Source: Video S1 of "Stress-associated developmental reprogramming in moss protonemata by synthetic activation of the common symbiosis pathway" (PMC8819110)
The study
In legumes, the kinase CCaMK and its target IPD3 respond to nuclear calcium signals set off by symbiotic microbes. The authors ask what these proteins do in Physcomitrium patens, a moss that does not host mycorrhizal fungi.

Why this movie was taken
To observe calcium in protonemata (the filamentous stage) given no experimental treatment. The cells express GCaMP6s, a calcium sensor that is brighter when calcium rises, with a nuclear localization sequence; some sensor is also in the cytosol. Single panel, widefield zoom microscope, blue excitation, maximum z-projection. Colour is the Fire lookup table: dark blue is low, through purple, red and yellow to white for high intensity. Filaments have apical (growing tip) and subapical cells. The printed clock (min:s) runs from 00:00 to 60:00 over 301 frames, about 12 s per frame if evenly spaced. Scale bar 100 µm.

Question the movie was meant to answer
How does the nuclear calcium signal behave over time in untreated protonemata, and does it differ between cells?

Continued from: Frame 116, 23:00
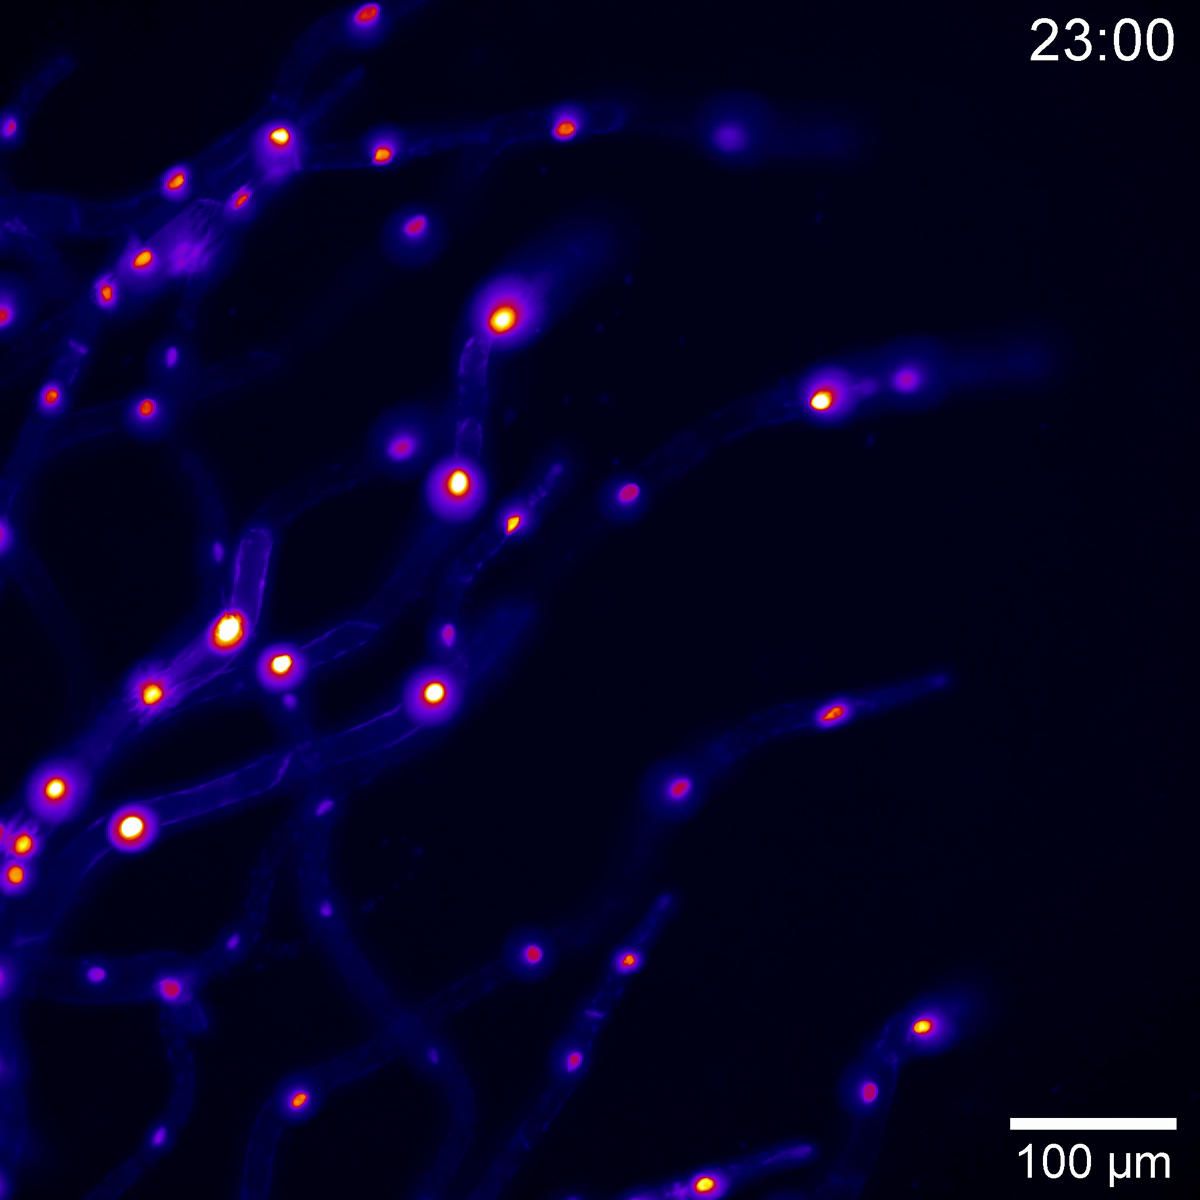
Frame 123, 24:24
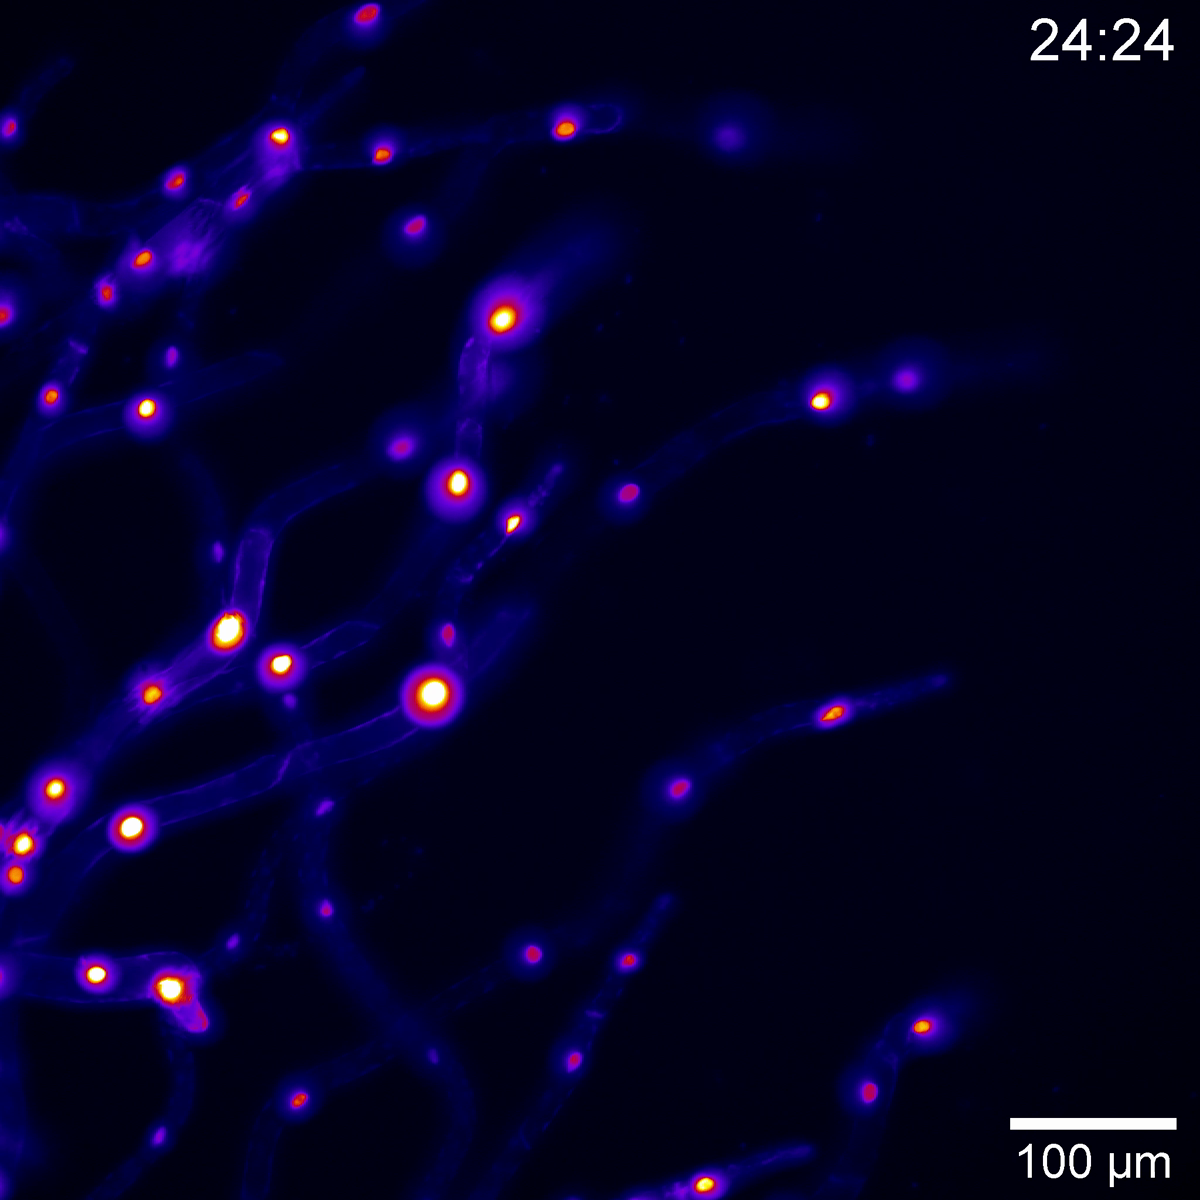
The cell beside the side outgrowth is firing again, about six minutes after its earlier rise, and this time the cell behind it clearly takes part. Both nuclei, roughly 45 µm apart, are already creeping up by 22:48, before the outgrowth's cytosol brightens modestly near 23:12. They then pass half of their rise within about one sampling step of each other, near 23:48, and are near saturation by 24:24. This near-simultaneous rise suggests a shared trigger or tight coupling rather than a signal stepping back from the outgrowth.

The outgrowth then brightens much more strongly by 24:24, after the nuclear rise. Its cytosol is therefore not just a starter: calcium may re-enter it, or be released there, while the nucleus stays high.

Elsewhere, the second long filament's fourth nucleus saturates by about 23:24 and holds. Cytosol in the front of that cell brightens later, until about 24:00, again nucleus first. The uppermost filament's fourth nucleus, which had only spiked before, rises strongly from about 23:24. Cells well behind the tips of both long filaments are thus entering strong nuclear activation, while their apical nuclei remain low. The relay's front nuclei remain high.

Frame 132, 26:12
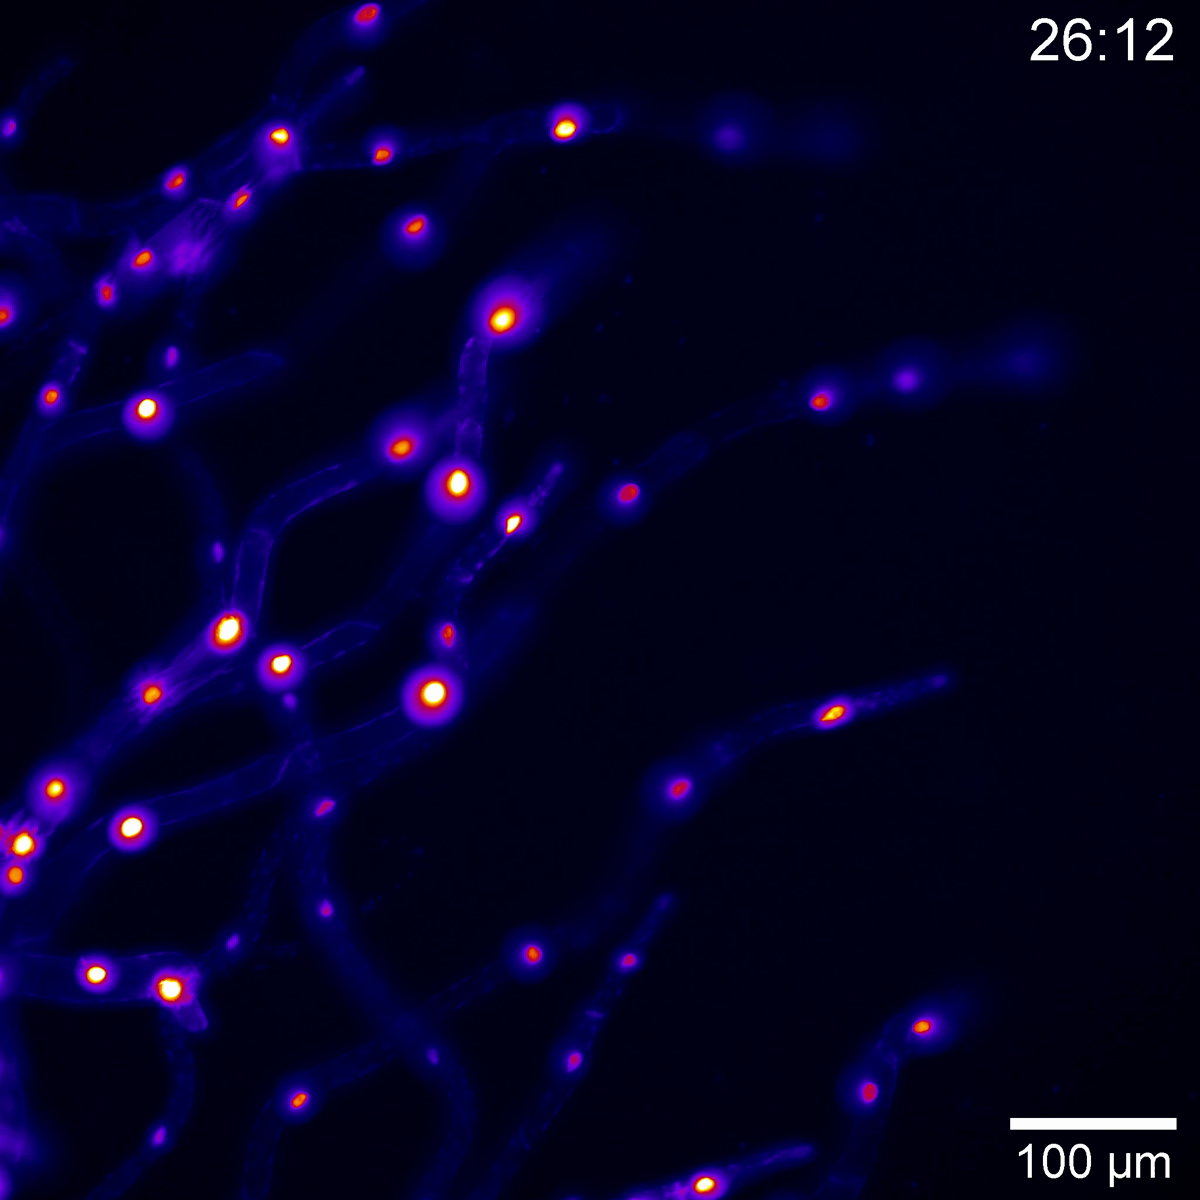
Calcium appears in the cytosol and then the nucleus of a cell that earlier failed to make this link. In the blurred filament behind the relay filament, apical cytosol is bright at 24:24 and extends back toward the nucleus by 25:12. It then clears as the nucleus climbs through 26:12. The same cell's signal at 21:00 left the nucleus nearly unchanged although it was at least as strong, so the size of the cytosolic rise does not explain the difference. Release channels may have regained sensitivity, or the cell behind, whose nucleus rose about five minutes earlier, may have sensitised or triggered this one.

In the second long filament from the top, the subapical nucleus recovers mostly by 25:36, and the tip then fires again, about four minutes after its previous rise. In the uppermost filament, the subapical nucleus strengthens from about 25:24 and peaks by 26:12, with a flash of cytosol ahead of it at 25:48, before its tip has clearly brightened. That cell, too, can lead the tip.

The side outgrowth's second cytosolic rise fades by 25:36, while its two adjacent nuclei stay high. Nuclear calcium is therefore cleared more slowly there, or still being released.

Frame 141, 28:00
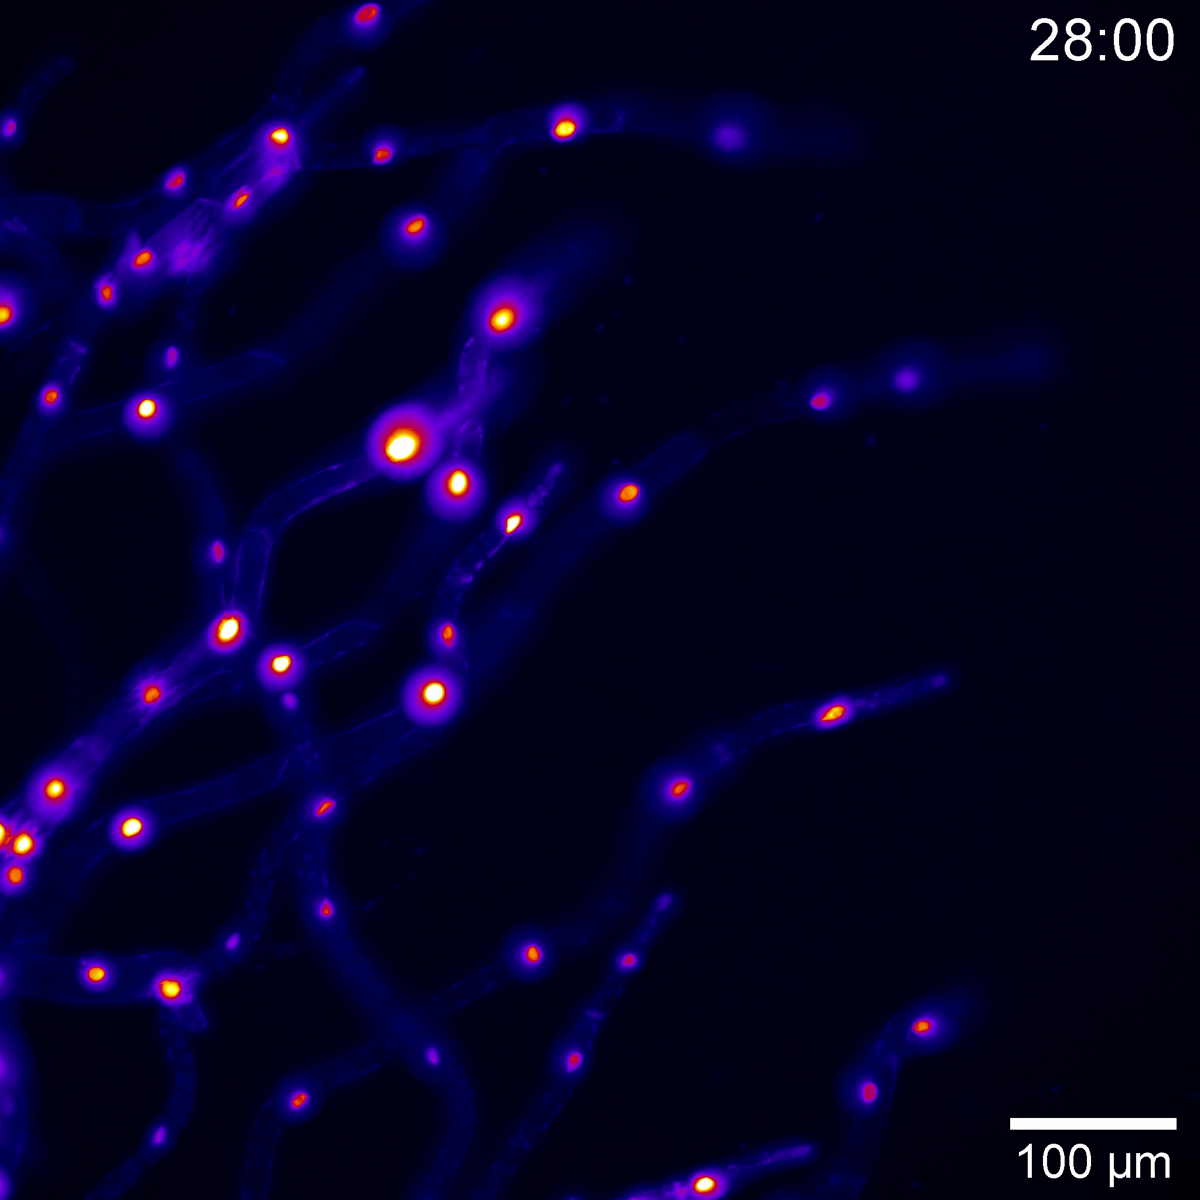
The blurred filament behind the relay filament now puts its nucleus ahead of its cytosol: the nucleus drives on to near saturation between 26:48 and 27:24, and the cytosol brightens clearly from about 27:12 and is still bright at 28:00. The earlier cytosolic rise had cleared before this, so this is a second one in the same activation, as in the side outgrowth. Calcium may leak or be released outward once the nucleus is high, or strong nuclear and cytosolic release may share a trigger; some out-of-focus nuclear glow adds to the signal close by.

In the second long filament from the top, the third nucleus rises from about 27:24 as the subapical one dims, so the new source is unlikely to be the cell ahead. It follows the fourth nucleus, which saturated some five minutes earlier. Forward spread from there would be several times slower than the relay's steps, and a local timer remains possible.

The uppermost filament's subapical nucleus recovers partly from its spike, then rises again from about 27:24. Its tip peaks near 27:00 and clears by 28:00, with little change in the apical nucleus. The two nuclei beside the side outgrowth now decline after roughly four minutes high, so their prolonged rise is reversible.

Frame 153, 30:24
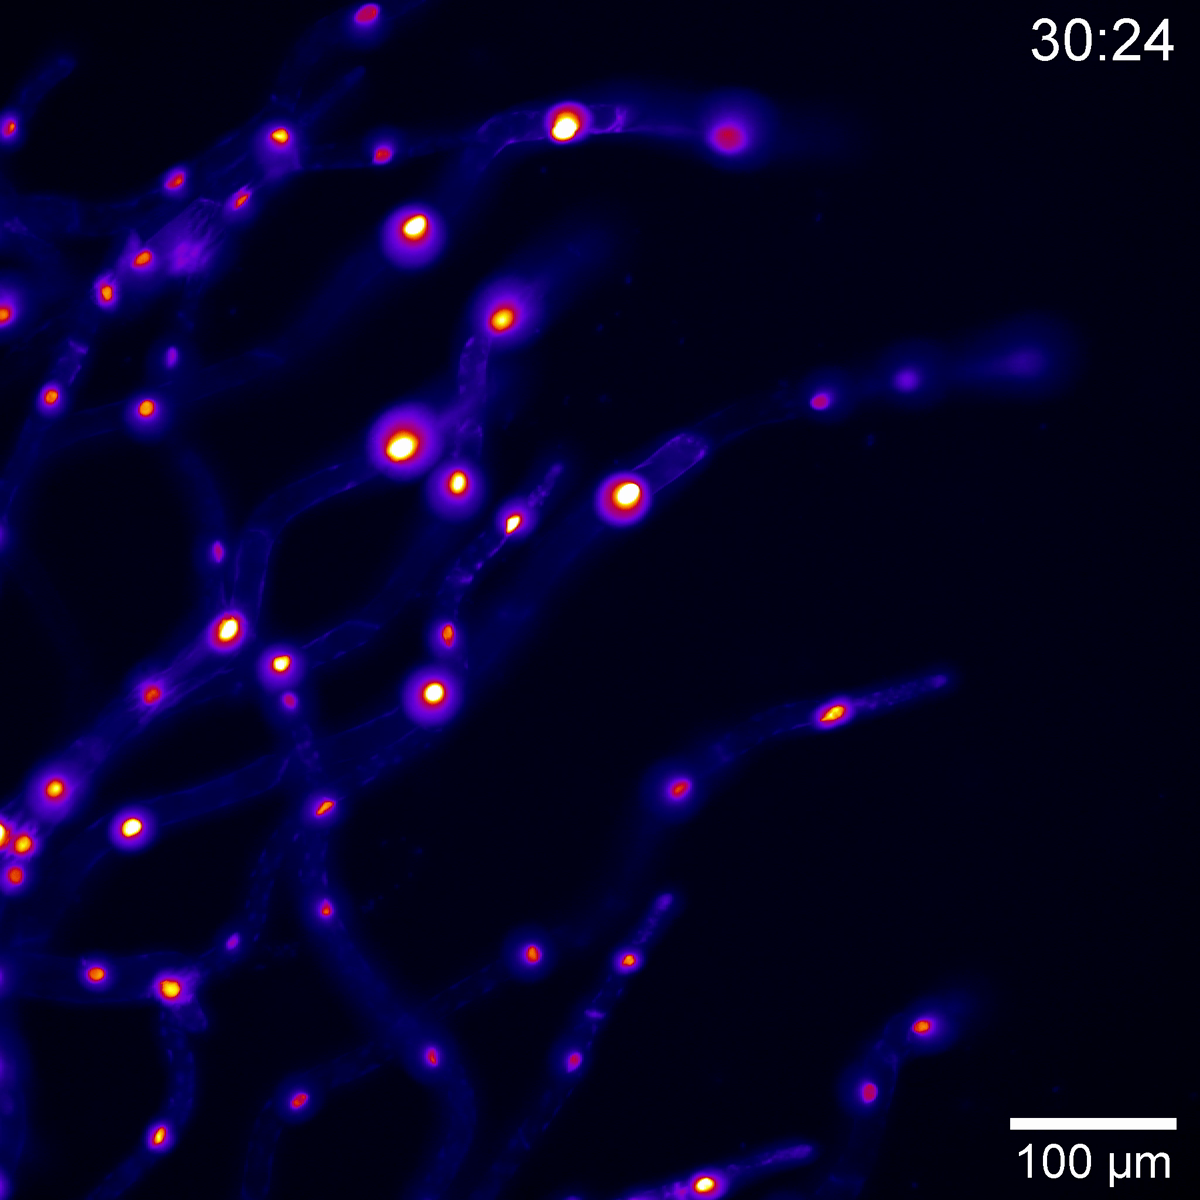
Strong nuclear activation is moving toward the tip of the uppermost filament, so neither propagation nor the apical nucleus's weak responses are fixed. Its fourth nucleus had risen near 24:00. The third now climbs steeply from about 28:24, and the subapical one, already raised, climbs with it or slightly ahead; both are near saturation by 29:36, and cytosol appears at the subapical cell's ends. The apical nucleus, unresponsive through several tip signals, climbs from about 29:12 and clearly by 30:24, with no new tip signal before it. A forward relay fits the overall order, but the subapical cell's early rise means separate local sources remain possible.

In the second long filament, the third nucleus drives to saturation by 29:12, while cytosol at its front cross-wall brightens gradually from about 28:48 and is still strengthening. Here the nucleus leads, as in the blurred filament, whose late cytosolic signal has since cleared with its nucleus still high. Calcium is thus handled separately in the two compartments. The second filament's tip fires again by 30:00, while the two nuclei behind it stay low.

In the lower older region, one thin-filament nucleus jumps within a single sampling step at about 30:24, apparently on its own.

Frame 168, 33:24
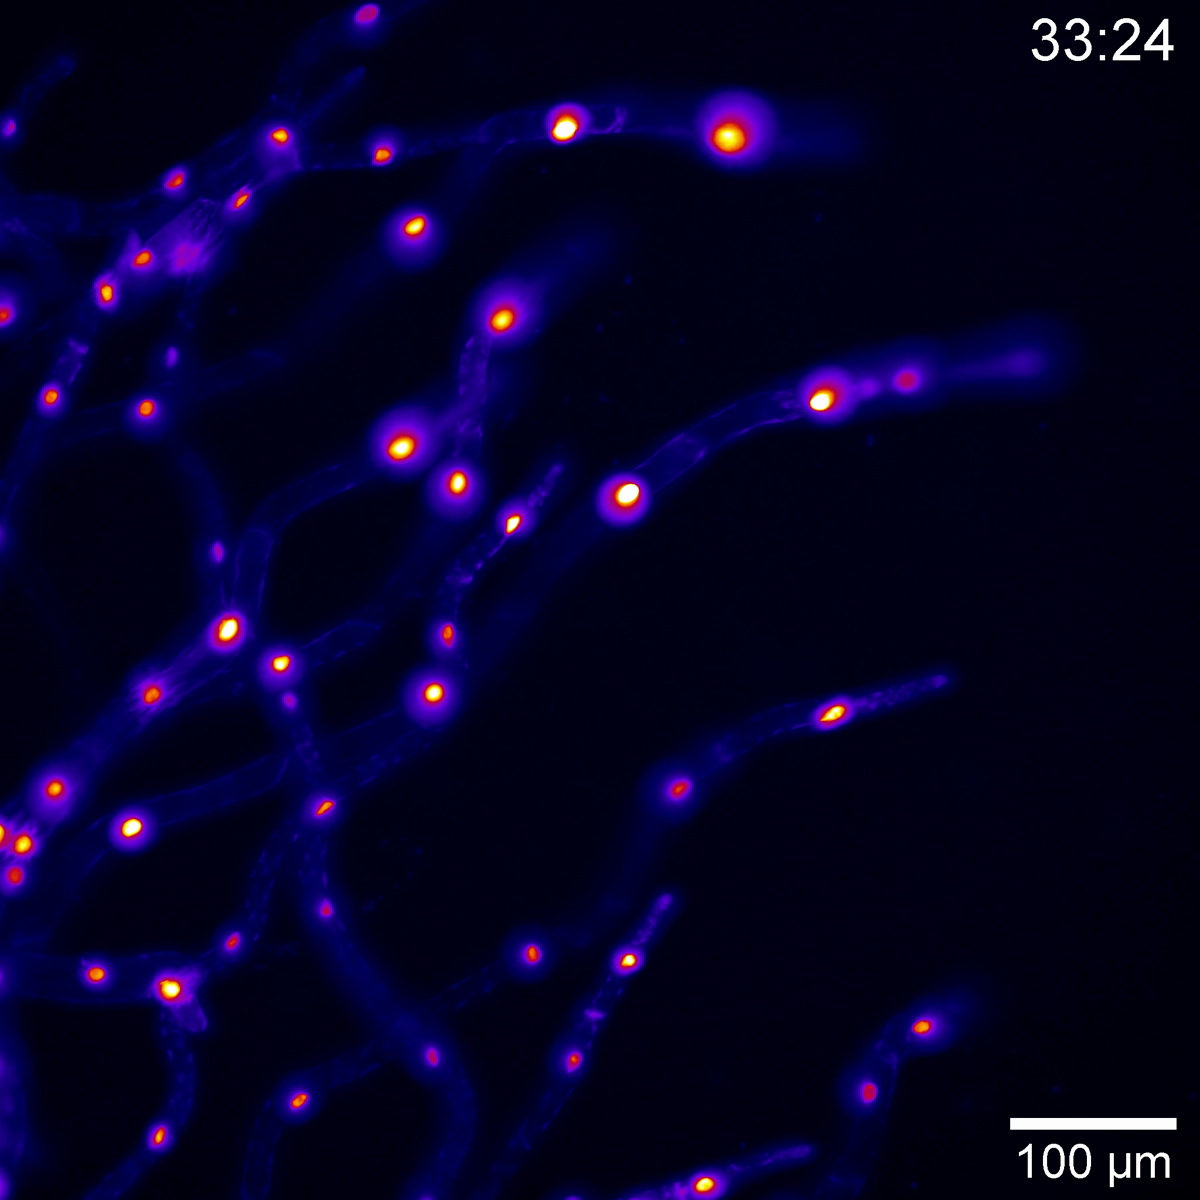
The second long filament now also activates its nuclei from back to front. With the third nucleus already saturated, the subapical one climbs slowly from about 31:00, steeply after 32:24, and saturates by 33:24 as cytosol ahead of it brightens. The apical nucleus then rises modestly while the tip fires again, so either source could have recruited it. The fifth, fourth, third and subapical nuclei have thus reached high levels in that order, with lags of about four to six minutes over steps of roughly 130 to 170 µm for the last two. At some 30 µm per minute, this is well below the backward relay's pace. It fits a slow priming signal, or local timers that happen to be ordered, better than the fast relay.

In the uppermost filament, the apical nucleus nears saturation by 32:00. The tip cytosol peaks around then and clears by 32:48, but the nucleus was already rising, so this tip signal did not start its response; it may have boosted it.

The streaky cell in the older part carries a cytosolic rise that shifts along it between 31:24 and 32:24, then fades, with little change in nearby nuclei. The thin-filament nucleus that jumped near 30:24 declines slowly and is still well above its earlier level.

